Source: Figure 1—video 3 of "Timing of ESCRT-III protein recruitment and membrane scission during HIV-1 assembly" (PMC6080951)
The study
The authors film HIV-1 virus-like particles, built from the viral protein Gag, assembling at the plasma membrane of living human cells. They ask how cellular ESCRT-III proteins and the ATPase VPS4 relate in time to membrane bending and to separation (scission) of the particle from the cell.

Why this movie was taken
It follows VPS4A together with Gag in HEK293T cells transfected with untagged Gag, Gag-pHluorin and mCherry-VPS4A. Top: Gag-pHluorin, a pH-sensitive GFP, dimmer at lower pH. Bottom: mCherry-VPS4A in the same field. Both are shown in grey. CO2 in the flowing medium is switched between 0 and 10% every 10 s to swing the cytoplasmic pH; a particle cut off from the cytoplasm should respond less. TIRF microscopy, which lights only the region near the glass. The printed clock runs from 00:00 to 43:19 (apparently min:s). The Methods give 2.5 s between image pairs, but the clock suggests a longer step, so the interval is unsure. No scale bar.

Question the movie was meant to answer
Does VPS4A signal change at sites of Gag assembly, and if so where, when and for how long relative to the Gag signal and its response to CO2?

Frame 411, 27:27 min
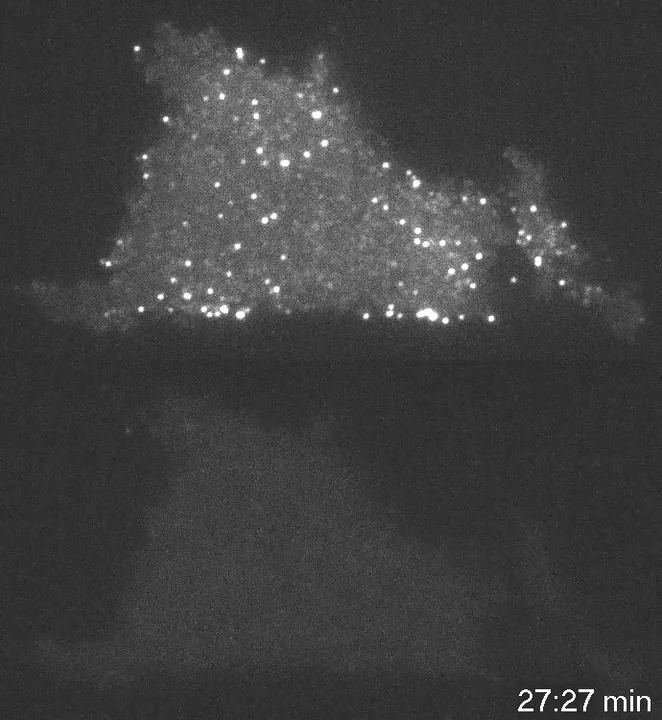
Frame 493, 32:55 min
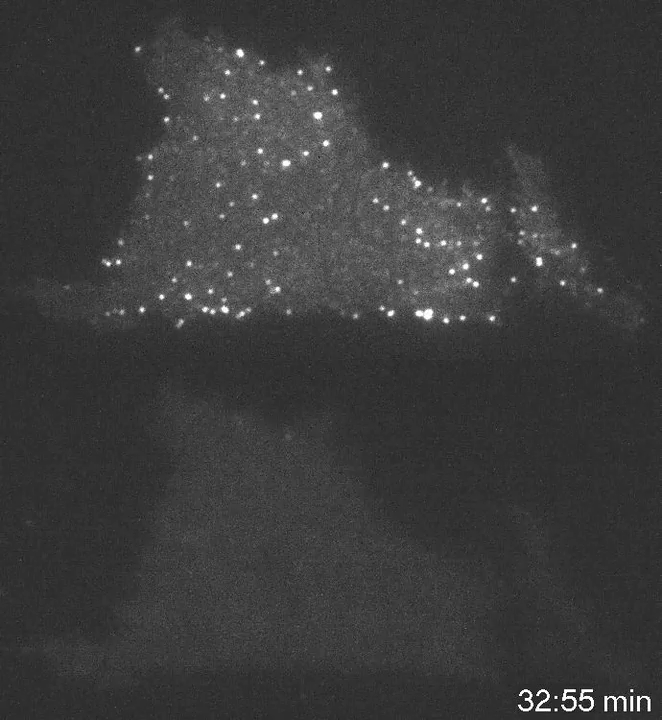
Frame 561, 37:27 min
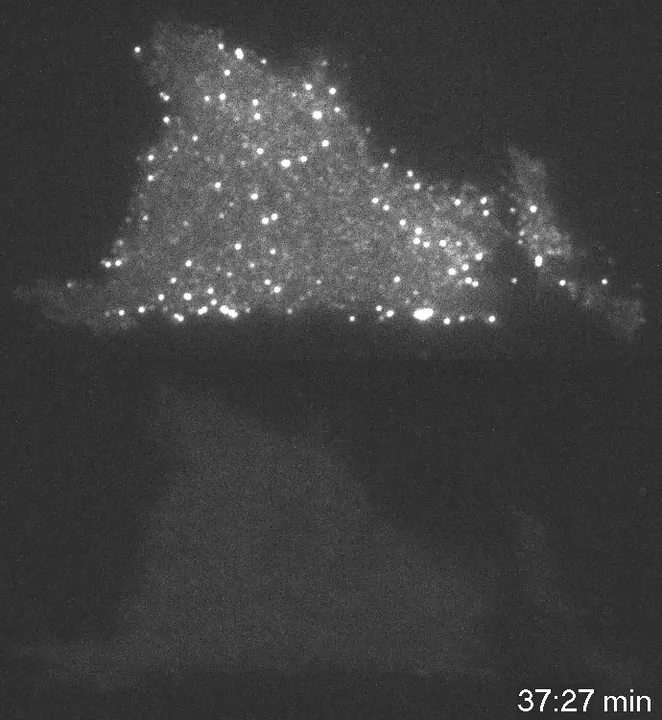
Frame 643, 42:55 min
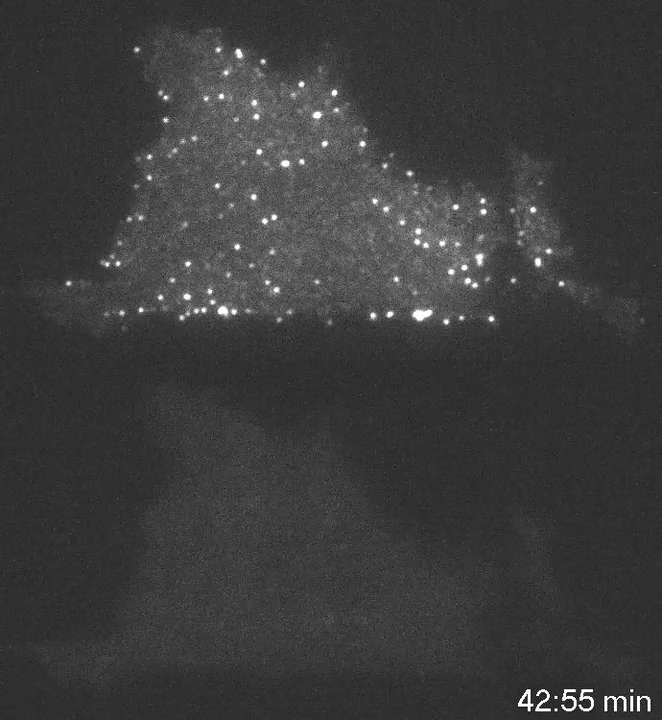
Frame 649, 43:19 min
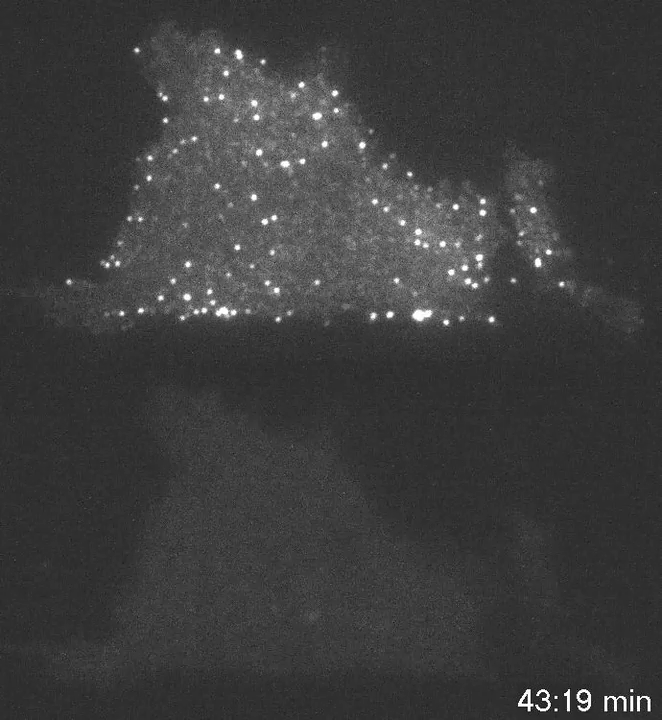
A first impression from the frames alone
A second double-visit particle, retried after about 8 min. Seen (traced in notes): VPS4A at 30:28-30:36 leaves the CO2 response intact. VPS4A at 38:30-38:38 is followed within half a minute by loss of the response, with Gag still bright. Inference: this independently repeats the lower-body pattern in the same cell. Unlike there, the first visit comes to an established spot, so failure would not be explained simply by an unfinished shell. The two gaps (about 8 and 17 min) suggest no fixed retry clock.

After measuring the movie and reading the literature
HIV particle released after second VPS4A visit
One HIV-like particle received the cell's VPS4A enzyme without separating, then received it again eight minutes later and lost its connection to the cell within about half a minute, a retry behaviour the source paper already reports.

What cannot be tested comes first: whether ESCRT-III was complete at the failed visit. This movie shows only Gag and VPS4A.

HIV particles stay joined to the cell by a narrow neck until ESCRT-III and VPS4 act. While the neck is open, Gag-pHluorin brightness follows the CO2 switching; once it closes, it does not.

The reader described one particle visited twice by VPS4A, connected after the first visit and cut off after the second. For that particle the pixels agree. The spot at (386,206) has two VPS4A pulses of equal height, at frames 459 and 579, 8.0 min apart, both within about 2 px of the Gag spot. Its CO2 response is 1.07±0.11 before, 0.92±0.07 between and -0.33±0.14 after, with the step at frame 583. That fall is the largest of 89 bright spots, and of 79 when the step may lie anywhere.

Some measurements weaken this. The response had slipped to 0.82±0.12 in the second half of the gap. A silent neighbour also lost some response, though far less sharply. The spot core is near the display ceiling.

A failed then a successful attempt remains the best account. Two particles under one spot would predict an immediate lasting loss at visit 1; the first half of the gap shows none (1.03±0.06). A small hidden partner is not excluded. The 'established spot' is largely right, but Gag still rose slightly afterwards.

The pattern is not universal in these data. In this movie 2 of 3 double-VPS4A spots fit; the other clear one is (229,274), with a 17.2 min gap, and (416,245) does not support it. In the CHMP4B movie 1 of 4 double-visit spots is clear, two fall partly and one is undecidable. With three particles the absence of a fixed retry clock is a suggestion only.

It is not new. The source paper has a section on this: multiple waves in about 20% of traces, scission only after the last, with examples in Figures 3B and 3C and a return arrow in the Figure 5 model. In its dual imaging CHMP4B accompanied repeated VPS4A waves, which argues against simple absence of that subunit. Figure 1G is probably the (229,274) particle, its early VPS4A peak unmarked. PMC7551432 later reports two VPS4 visits on 30% of wild-type particles.

What remains is one additional, well-measured example with a longer gap than those in Figure 3.

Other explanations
1. Two particles under one spot, one released at each visit (about 9%). For: below the optical limit, Gag still rising slowly, VPS4A centres about 1 px apart, response weakening late in the gap. Against: a release at visit 1 should remove its share at once and for good, but the first half of the gap reads 1.03±0.06 against 1.00-1.07±0.12 before, and nothing remains after visit 2. A small partner is not excluded.
2. First VPS4A from a neighbour or passing vesicle (about 3%). For: transient specks are common in this channel. Against: co-centred within 2 px, peak equal to visit 2, neighbour silent.
3. Response loss from focus, drift, merging or saturation (about 3%). For: neighbour response also falls, core near the ceiling, late drift. Against: Gag stays bright, drift follows the loss, clipped fraction does not increase, the signal without background subtraction falls 2.04 to 0.78, about the membrane level, and the step is the largest of 89 and of 79 spots.

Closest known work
PMC6080951 (opened; the source and nearest): same construct, same pH readout, same failed-then-retried pattern. Left as new: only one more example, with an 8 min gap longer than those in its Figure 3.
PMC7551432 (opened): wild-type Gag, 30% of 40 particles with on average two VPS4 visits, 20% with two CHMP4B visits; 'stuttering' 4±3 min apart when ALIX interactions are lost. Same repeated visits at minute spacing; no per-visit pH scission readout in the passages read.
Jouvenet 2011 and Baumgärtel 2011: repeat rounds, known here only as cited by the source; not opened.
PMC3386619 and PMC4023924 (passages opened): transient late VPS4 recruitment; no repeats in the passages read.

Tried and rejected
Low-threshold red-spot detection gave 2029 hits and was dropped for site-centred traces. A weak third VPS4A rise at frames 617-619, after response loss, is not credited: centre 3 px away and twice as broad. Ring-aperture responses were too noisy and membrane-mixed to decide. The fig2-video1 scan gave edge and CO2 artefacts. The strict scan missed the second visit at (229,274), so no repeat frequency is claimed from it. Presence of an ESCRT-III subunit at the first visit cannot be tested here.

